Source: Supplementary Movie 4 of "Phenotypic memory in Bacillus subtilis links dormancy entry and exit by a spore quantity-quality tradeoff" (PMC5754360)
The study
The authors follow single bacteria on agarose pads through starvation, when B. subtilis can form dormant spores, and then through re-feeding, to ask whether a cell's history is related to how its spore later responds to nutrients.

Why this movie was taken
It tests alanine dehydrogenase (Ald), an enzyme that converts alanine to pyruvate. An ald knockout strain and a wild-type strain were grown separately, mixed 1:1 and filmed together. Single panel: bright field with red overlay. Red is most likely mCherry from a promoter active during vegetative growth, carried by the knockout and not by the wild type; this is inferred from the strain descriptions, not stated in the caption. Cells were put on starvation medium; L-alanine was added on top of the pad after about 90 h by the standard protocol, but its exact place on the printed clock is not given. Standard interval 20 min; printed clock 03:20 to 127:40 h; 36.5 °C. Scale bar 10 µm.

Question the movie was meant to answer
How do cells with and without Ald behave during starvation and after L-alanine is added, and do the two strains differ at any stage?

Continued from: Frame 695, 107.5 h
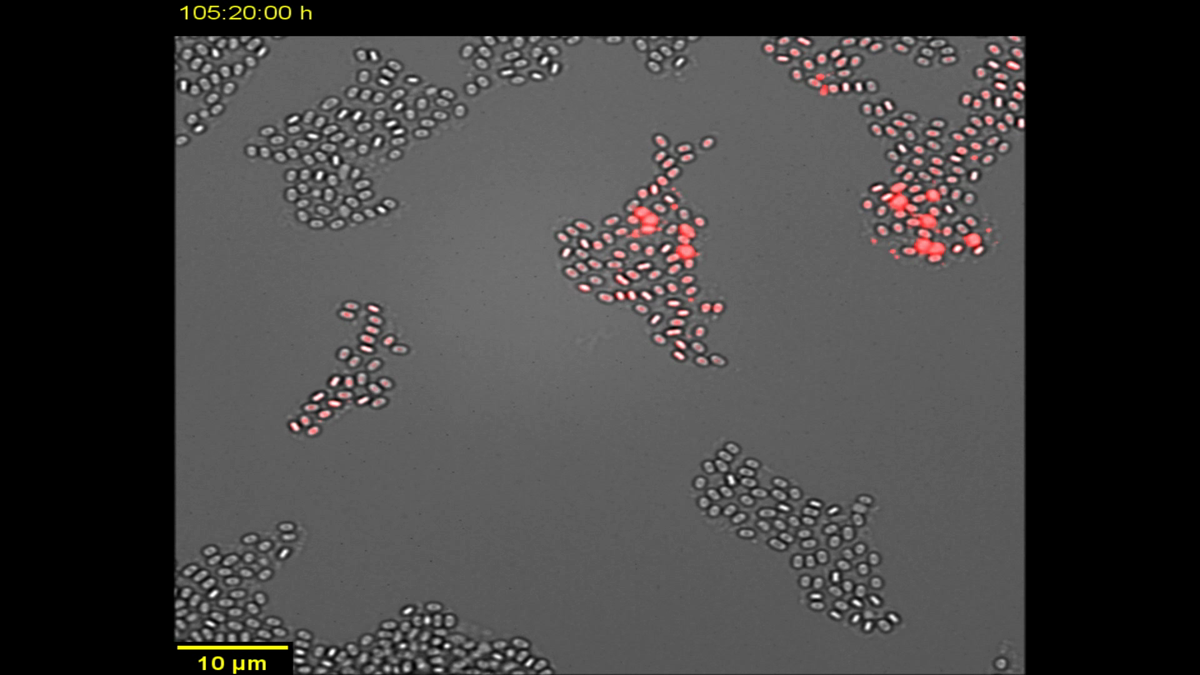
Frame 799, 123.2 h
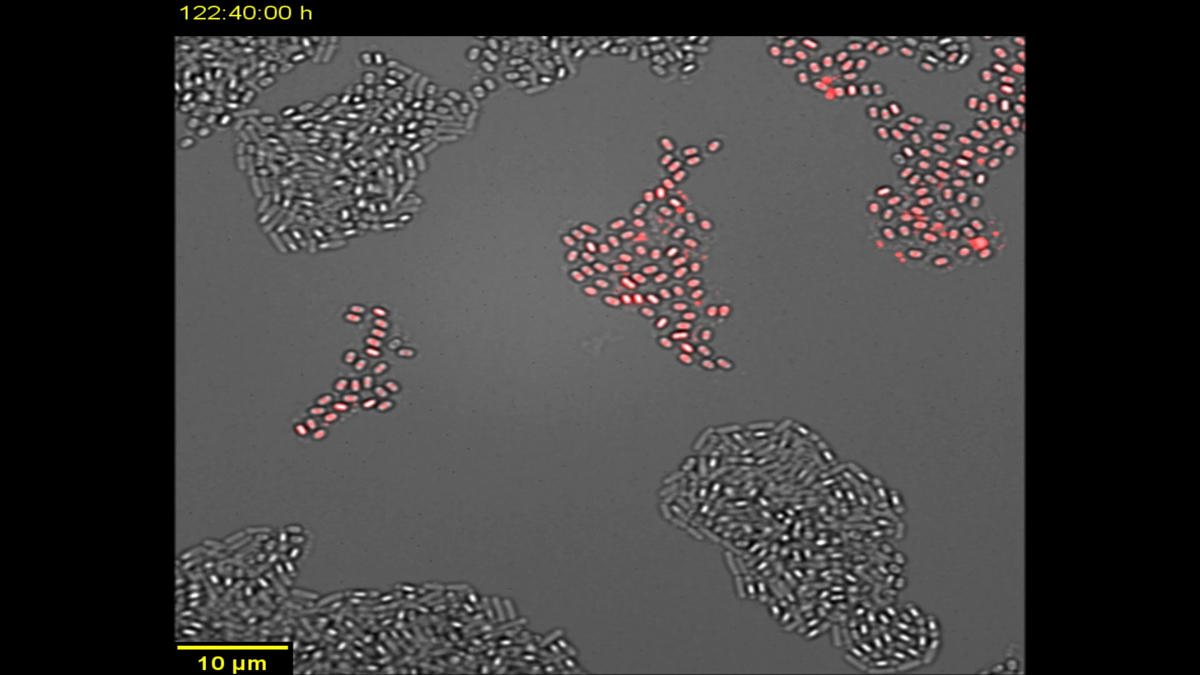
Ald now separates the strains at outgrowth: wild-type spores revive into growing rods, while the knockout stays as single spore-sized bodies. Germination first levels off at about 87% in both strains by 107:00. Wild-type cells then begin to emerge from their coats by about 108:20 and are clearly elongating by 110:20. By 117:00, dividing rods pack and widen the colonies, although many germinated relatives were still spore-sized at 113:00. Even unmarked cells between the upper-right knockout arms elongate, so poor alanine supply is unlikely to explain the knockout's arrest. Because equal shares had germinated, the block lies after GerA signalling: without Ald, alanine probably cannot be turned into enough pyruvate for energy and building blocks. Other work likewise finds that Ald-dependent alanine metabolism powers outgrowth when L-alanine is the only supply [PMC7784978]. A few germinated knockout bodies later lose their core mCherry and probably lyse.

From about 118:20, bright oval bodies multiply inside wild-type colonies, far outnumbering the leftover spores. Many are probably new forespores as the small nutrient supply runs out, though gaps between cells can mimic them.

The knockout's rounded mCherry-rich clumps mostly collapse between 114:00 and 122:40 without regrowing, so they were probably dead or dying remnants.

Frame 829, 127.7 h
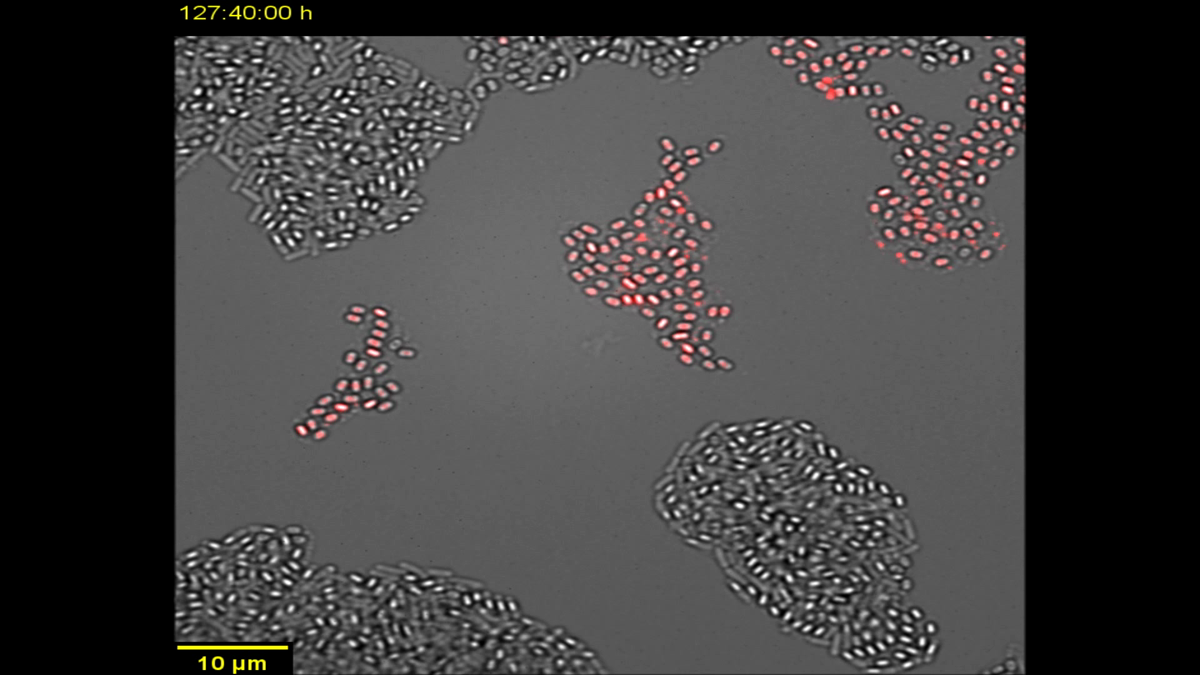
Wild-type cells are turning from outgrowth to a second round of sporulation, while the knockout stays arrested as single spores. Bright oval bodies multiply through the wild-type colonies, reaching about 100 in the lower-right colony, where only two ungerminated spores had been left. Along its right shoulder they gain contrast where they lie and persist to 127:40. That favours new forespores over packing gaps. Growth is tapering but not finished: rods fill the space between the two upper-left colonies, and the lower-right colony widens by only about 7% in 5 h. L-alanine probably supported this brief growth through Ald, then ran low.

No knockout spore elongates or divides more than 20 h after the up-shift, and the left and central families cover no more area than at 105:00, while the lower-right wild-type colony has more than doubled. Loss of Ald leaves growth, sporulation and germination possible but blocks outgrowth here. In the upper-right lobe, the large mCherry-rich remnant disappears by 123:40. One nearby spore-sized body loses its core mCherry by about 126:00, leaving a grey shell; a germinated spore probably lysed. Whether the other germinated knockout spores remain viable is unresolved.

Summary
*Bacillus subtilis* responds to starvation by turning some of its cells into dormant spores, and to nutrients by reversing this. From 03:20, isolated rods of both strains grew into microcolonies on residual nutrients, and mCherry rose in the presumed knockout. Forespores became refractile from about 10:00 in wild type and 10:40 in the knockout, first in a few cells while relatives still divided. Numbers rose in parallel to a plateau by 17:40, with a smaller late wave between 23:00 and 30:00 in both. Mother cells lysed and released spores, visibly in the knockout from about 14:40 to 50 h. Cells without visible spores rounded up and broke down over the following days. By 103:20, both strains were mostly refractile, dormant spores.

After the up-shift, spores of both strains lost refractility one by one, about 72% by 105:00 and 87% by 107:00 in each, consistent with GerA-triggered cortex hydrolysis and core rehydration. Wild-type cells emerged from about 108:20 and refilled their colonies with dividing rods, many of which probably re-sporulated from about 118:20. Knockout spores never elongated. Ald probably supplies pyruvate from alanine for outgrowth.

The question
The movie largely answers this. Before re-feeding, both strains grew, sporulated on a similar schedule, released spores and stayed dormant (19:00, 30:00, 103:20). Mother-cell lysis looked later in some knockout families, but wild-type lysis had no marker. After re-feeding, germination was indistinguishable in pace and extent (105:00-107:00), and about one spore in eight stayed bright in each. The strains differ at outgrowth: at 127:40, wild-type colonies hold many new cells, while the three main knockout families remain single spores. The arrest therefore follows germination. Strain identity is inferred, few founders are visible, and without complementation Ald cannot be proved responsible. In other work, Ald-positive neighbours protect ald spores from premature germination by clearing alanine [PMC11077977], so the mixture may hide a defect during starvation.

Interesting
1. Knockout spores keep core mCherry through dormancy and, in most, after loss of refractility. Vegetative protein is probably packaged in the forespore, so wild-type spores might inherit Ald the same way. I am fairly sure of packaging. In other work, Ald-mCherry is detected in spores and correlates with their revival [PMC7784978]. Depleting Ald after spore formation, with only L-alanine supplied, would test whether the packaged enzyme is needed.

2. Surviving cells without visible spores round up in both strains (about 44-60 h), often before disappearing. Wall digestion under energy exhaustion is likely, but whether they are alive is unknown. Wall and membrane-potential dyes, autolysin mutants and re-feeding at different ages could tell death from a wall-deficient survival state.

3. Wild-type cells appear to form new forespores within about 10 h of first emergence. Alanine may support only a short growth burst before starvation signals return. I am fairly sure, because the new bright bodies far outnumber the leftover spores, though gaps between packed cells can mimic some. Forespore-specific and Spo0A reporters, at several L-alanine doses, would test this.

